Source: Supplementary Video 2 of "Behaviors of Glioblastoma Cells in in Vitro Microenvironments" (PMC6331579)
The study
The authors grow four human glioblastoma cell lines (LN229, SNB19, U87, U251) in arrays of hollow micro-chambers moulded in collagen I gel (6 mg/mL) and closed with a collagen top layer, and compare their shape, proliferation, migration and invasion.

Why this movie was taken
It is one of a set of four, one per cell line, filmed in a single collagen micro-chamber on Day 1 after seeding (Day 0); this one is SNB19, with no drug treatment. The cells express GFP introduced by lentivirus, so green marks the cells; the collagen is not labelled. Single panel, 21 frames. The chambers measure 200 × 200 µm, but the frame has no scale bar. The methods describe time-lapse imaging on an inverted fluorescence microscope every 15 min for 12.25 h, at 37 °C and 5% CO2; whether this 21-frame file keeps that interval, or which part of the recording it covers, is not stated, and no clock is printed.

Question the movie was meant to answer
What shapes do SNB19 cells take in a collagen micro-chamber, and how, if at all, do their positions and shapes change over time?

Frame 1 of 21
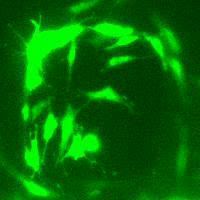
SNB19 glioblastoma cells, one day after seeding, have attached to a hollow chamber in collagen I and spread along its surfaces. The collagen is unlabelled, so the cells' own GFP reveals the chamber by outlining its walls. In general, glioma cells grip collagen through integrins, extend actin-rich protrusions, and pull themselves along with actomyosin contraction. Soft collagen usually favours slender, polarised shapes, and the movie asks whether these cells hold such shapes and positions or keep changing them.

Most cells here are already spindle-shaped or bipolar, with thin processes at their tips, so they are adherent and polarised. Those on the walls lie lengthwise along them, probably guided by the edge, while others stretch across the interior, presumably on the floor or lid collagen. At one corner several cells seem to be packed into a continuous mass, though saturated GFP hides their borders. Fine protrusions from this mass reach outward past the wall line, which could be early probing of the collagen; a single plane cannot show whether they enter it. One cell in the lower interior is round beside a spread, spiky neighbour; it could be preparing to divide, loosely attached or dying. Later frames should help separate these. Much of the chamber remains unoccupied, leaving room to migrate.

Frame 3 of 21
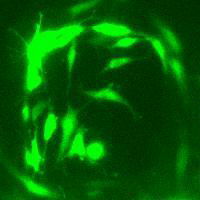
The cells are remodelling their protrusions faster than they move their bodies. The central cell stays in place while one process lengthens and curves into the open chamber, and its upper corner thins to a small projection. The slender spindle below the corner mass also extends its lower process. Just inside the upper wall, another cell draws in its tail and becomes more compact. This turnover probably reflects actin-driven extension at some tips, with adhesion release and actomyosin contraction at others. The corner mass holds its ground, although its forked outward protrusion loses a branch, which fits probing rather than progressive invasion.

The round cell is the exception: over two steps it shifts by about half its diameter and separates from its neighbour, which narrows to a triangle as fine processes around the pair fade. Staying smooth and round while shifting suggests weak attachment. Mitotic rounding remains possible, since no division is visible, and the absence of obvious blebs or fragments gives no support for death.

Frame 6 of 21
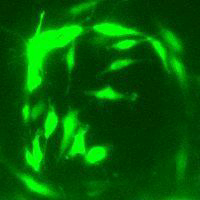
The cells keep redirecting their protrusions while their bodies advance only slightly. The central cell abandons its long curved process: a short branch appears near the bend, the old shaft fades, and the new arm ends in a small knob, probably an actin-rich tip testing fresh collagen. Its upper projection is also drawn in, so protrusions seem to compete while the body stays put.

The round cell becomes oval and gains a faint extension at the end facing the open chamber, suggesting it is regaining adhesion and polarity. This weakens mitotic rounding, although early division elongation remains possible without a visible furrow. Its triangular neighbour pushes out a ruffled upper tip, and the spindle nearer the wall inches toward its lengthening front with a thin tail trailing behind, a pattern of polarised crawling. Along the upper wall, one cell extends its tapered end toward its neighbour. The corner mass remains anchored; its outward spike persists, but no cell body follows it, so invasion is still not shown.

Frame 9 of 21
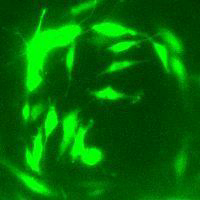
The cells go on exchanging contacts and protrusions while most bodies stay in place. The previously oval cell loses its faint extension, becomes nearly round again and shifts back against its triangular neighbour, so my reading that it was regaining polarity looks wrong; its elongation was transient. Weak adhesion with cortical tension pulling it round fits, and mitotic rounding is again possible, but no furrow is visible.

The neighbour is polarising instead: its ruffled tip splits, then one arm persists, lengthens into open space and ends in a knob, while its base narrows. The central cell's leading arm fans into small branches as its opposite process shortens, probably because tip adhesions are still being tested.

At the upper far corner, a wall cell abruptly draws in its upper end late in the interval and thickens, leaving fine threads toward its neighbours, consistent with adhesion release followed by contraction. The lower-wall spindle extends a process outward past the wall line and its body glides slightly the same way, with its rear moving up behind it, so here traction does seem to reach the body. The corner mass's spike lengthens slightly, but no body follows it.

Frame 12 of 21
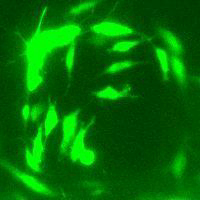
Traction is now moving at least one body clearly, not just its protrusions. The far-corner wall cell that had pulled in its upper end withdraws further from the shared threads and pushes a blunt tip down along the wall, shifting its body the same way. Rear release followed by advance is typical of mesenchymal crawling, and the wall probably guides it. Along the upper wall, one cell withdraws its pointed tail, while the cell beneath it shortens its rear and edges toward its opposite end.

The central cell stays put as its branched arm splits: one branch folds back toward the body while the other persists as a thin strand, so that lead is not being stabilised. The triangular cell's knobbed arm becomes a slender, straight process.

Its round companion slides around the neighbour's base by almost half its own diameter, then slips partway back and ends tucked against it. Less of it shows, but its free edge keeps almost the same curvature, so overlap explains the smaller look better than shrinkage. Such easy sliding points to weak adhesion; prolonged rounding without a furrow makes mitosis less convincing. The corner mass's outward spikes persist, but no body follows.

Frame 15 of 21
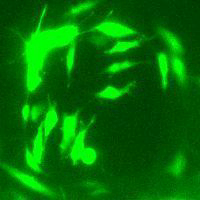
The cells are selecting among competing protrusions, and the far-corner wall cell turns its choice into travel. It drops its link to the shared threads and slides further down the wall behind a lengthening front that tapers from a blunt knob, strengthening the case for directed mesenchymal crawling.

The central cell reverses the outcome I suggested: its thin strand fades, while the folded branch first thickens and then swings outward as a ragged arm. Its body barely moves, perhaps because no tip adhesion is yet strong enough to pull it. The cell below the upper-wall cell regrows a process at its shortened rear, so its polarity was not settled. The upper-wall cell edges away from the corner mass, widening the gap by about half and leaving a taut thread, probably a retraction fibre or a lasting contact. On its outer side a faint thread gives way to a short, bright-tipped spike, as if an outward attachment had let go and recoiled.

The round cell now hardly moves. Its full, smooth disc stands out because the neighbour grows a tail from its base and the notch between them deepens, which again favours overlap over shrinkage. It still shows no furrow. The lower-wall spindle keeps gliding outward behind its process, whereas the corner mass's spikes remain without a body following.

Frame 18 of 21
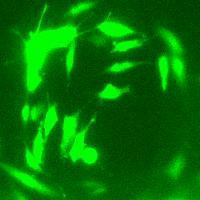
Contraction now outweighs extension in several cells, which pull protrusions in without travelling far. The central cell steadily shortens its ragged arm to a blunt stub and draws in its opposite tip, while a small projection re-forms on its upper side. This is another failed lead, probably because tip adhesions released before they could carry traction.

The cell beneath the upper-wall cell withdraws the rear process it had regrown, so that reversal of polarity was brief. Its rear ends as two small prongs, probably the last adhesion sites, and its body shifts slightly toward the far wall. Its front briefly extends a tip and then blunts again, so the gain is small. The far-corner wall cell creeps on down the wall, but more slowly.

By contrast, the triangular cell keeps its straight, knob-tipped arm while trimming its basal tail, though the body barely follows. The round cell stays smooth and unfurrowed, and no body follows the corner mass's spikes.

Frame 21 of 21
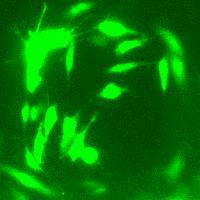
The cells continue to contract and tidy up their ends, and traction carries only some of them forward. The cell beneath the upper-wall cell quickly absorbs its two rear prongs, leaving a smooth, rounded back, then pushes a faint tip toward the far wall. This supports the idea that the prongs were its last rear adhesions. The spindle below it slims and advances slightly while its leading thread strengthens and now appears to reach the far-corner wall cell, though one plane cannot prove contact.

The upper-wall cell rounds its body and loses its outward spike, while the nearby end of the corner mass draws back. Their connecting thread spans the wider gap, so it still holds, probably under tension. Short new projections sprout along the mass's outer edge. The central cell becomes more compact around a thinning stub, with no new lead. The far-corner wall cell's front has stopped, but its rear still catches up, so its body creeps on as it shortens.

The round cell ends unfurrowed, so its state remains unresolved. Over the movie, these mostly spindle-shaped cells reshape their protrusions far more than they relocate, and none visibly divides. Only the lower-wall spindle shifts its body behind a process crossing the wall line, and one plane cannot show whether it enters the collagen.

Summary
SNB19 cells grip collagen, extend competing protrusions and move mainly when a front holds while the rear releases. In frames 1–6 the central cell replaced one leading process with another, its body nearly fixed. From frame 8 a far-corner wall cell released its upper end, then slid along the wall, fastest in frames 9–15. By frame 21 its front had stopped and only its rear was catching up, after a total move of about two-thirds of its length. The lower-corner spindle glided more slowly, by roughly a third of its length over the movie, behind a process extending outward. Meanwhile the triangular cell stabilised one straight arm without following it. From frame 15 to 21 contraction dominated: the central cell became compact, the cell beneath the upper-wall cell lost its rear prongs, and the corner mass drew back along the upper wall. These are frame times; 15-min spacing would make the movie 5 h, but this is unconfirmed.

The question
Most SNB19 cells are spindle-shaped, bipolar or tapered, with thin processes; one is mostly round, and a saturated corner mass hides individual outlines (frame 1). The authors' movie of this line on a dish shows broader cells with ruffled rims, and elsewhere SNB19 on flat substrates is multipolar, quick to change shape and random in its migration (PMC5542187). The slender form therefore probably reflects the collagen chamber, while the restless protrusions may belong to the line. Shapes change continually: the central cell goes from a long-armed form to a compact one (frames 1, 6, 12, 15, 21). Positions change less: the far-corner cell and the lower-corner spindle move most clearly, others shift by a fraction of their length, and much of the interior stays empty. The answer is clear for single in-focus cells but partial overall: one chamber in one plane over an uncertain duration cannot establish invasion or differences between cell lines.

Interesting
First, a thread between the corner mass and the upper-wall cell survives while its gap roughly doubles (frames 12–21); a fainter one between the central cell and its broad neighbour fades by frame 5. The survivor could be a retraction fibre or a cell-to-cell bridge resembling a tumour microtube. I am confident that it persists, but not of its identity. Actin and membrane labelling, laser cutting and dye transfer would test tension and continuity.

Second, the round cell stays unfurrowed apart from a brief elongation (about frames 4–8), and slides around its neighbour's base (frames 9–12). In the companion LN229 chamber, rounded cells split into obvious doublets, so a similar in-focus division should be visible here. Weak adhesion, mitotic delay or early death are possible; I favour weak adhesion, with low confidence. A histone reporter, a death dye and adhesion labelling would separate them.

Third, the lower-corner spindle extends beyond the wall line and its body follows (frames 6–21). This could be early invasion or crawling on collagen in another plane. The shift is clear; invasion is a guess. Confocal stacks with collagen reflectance, with and without protease inhibition, would test it.

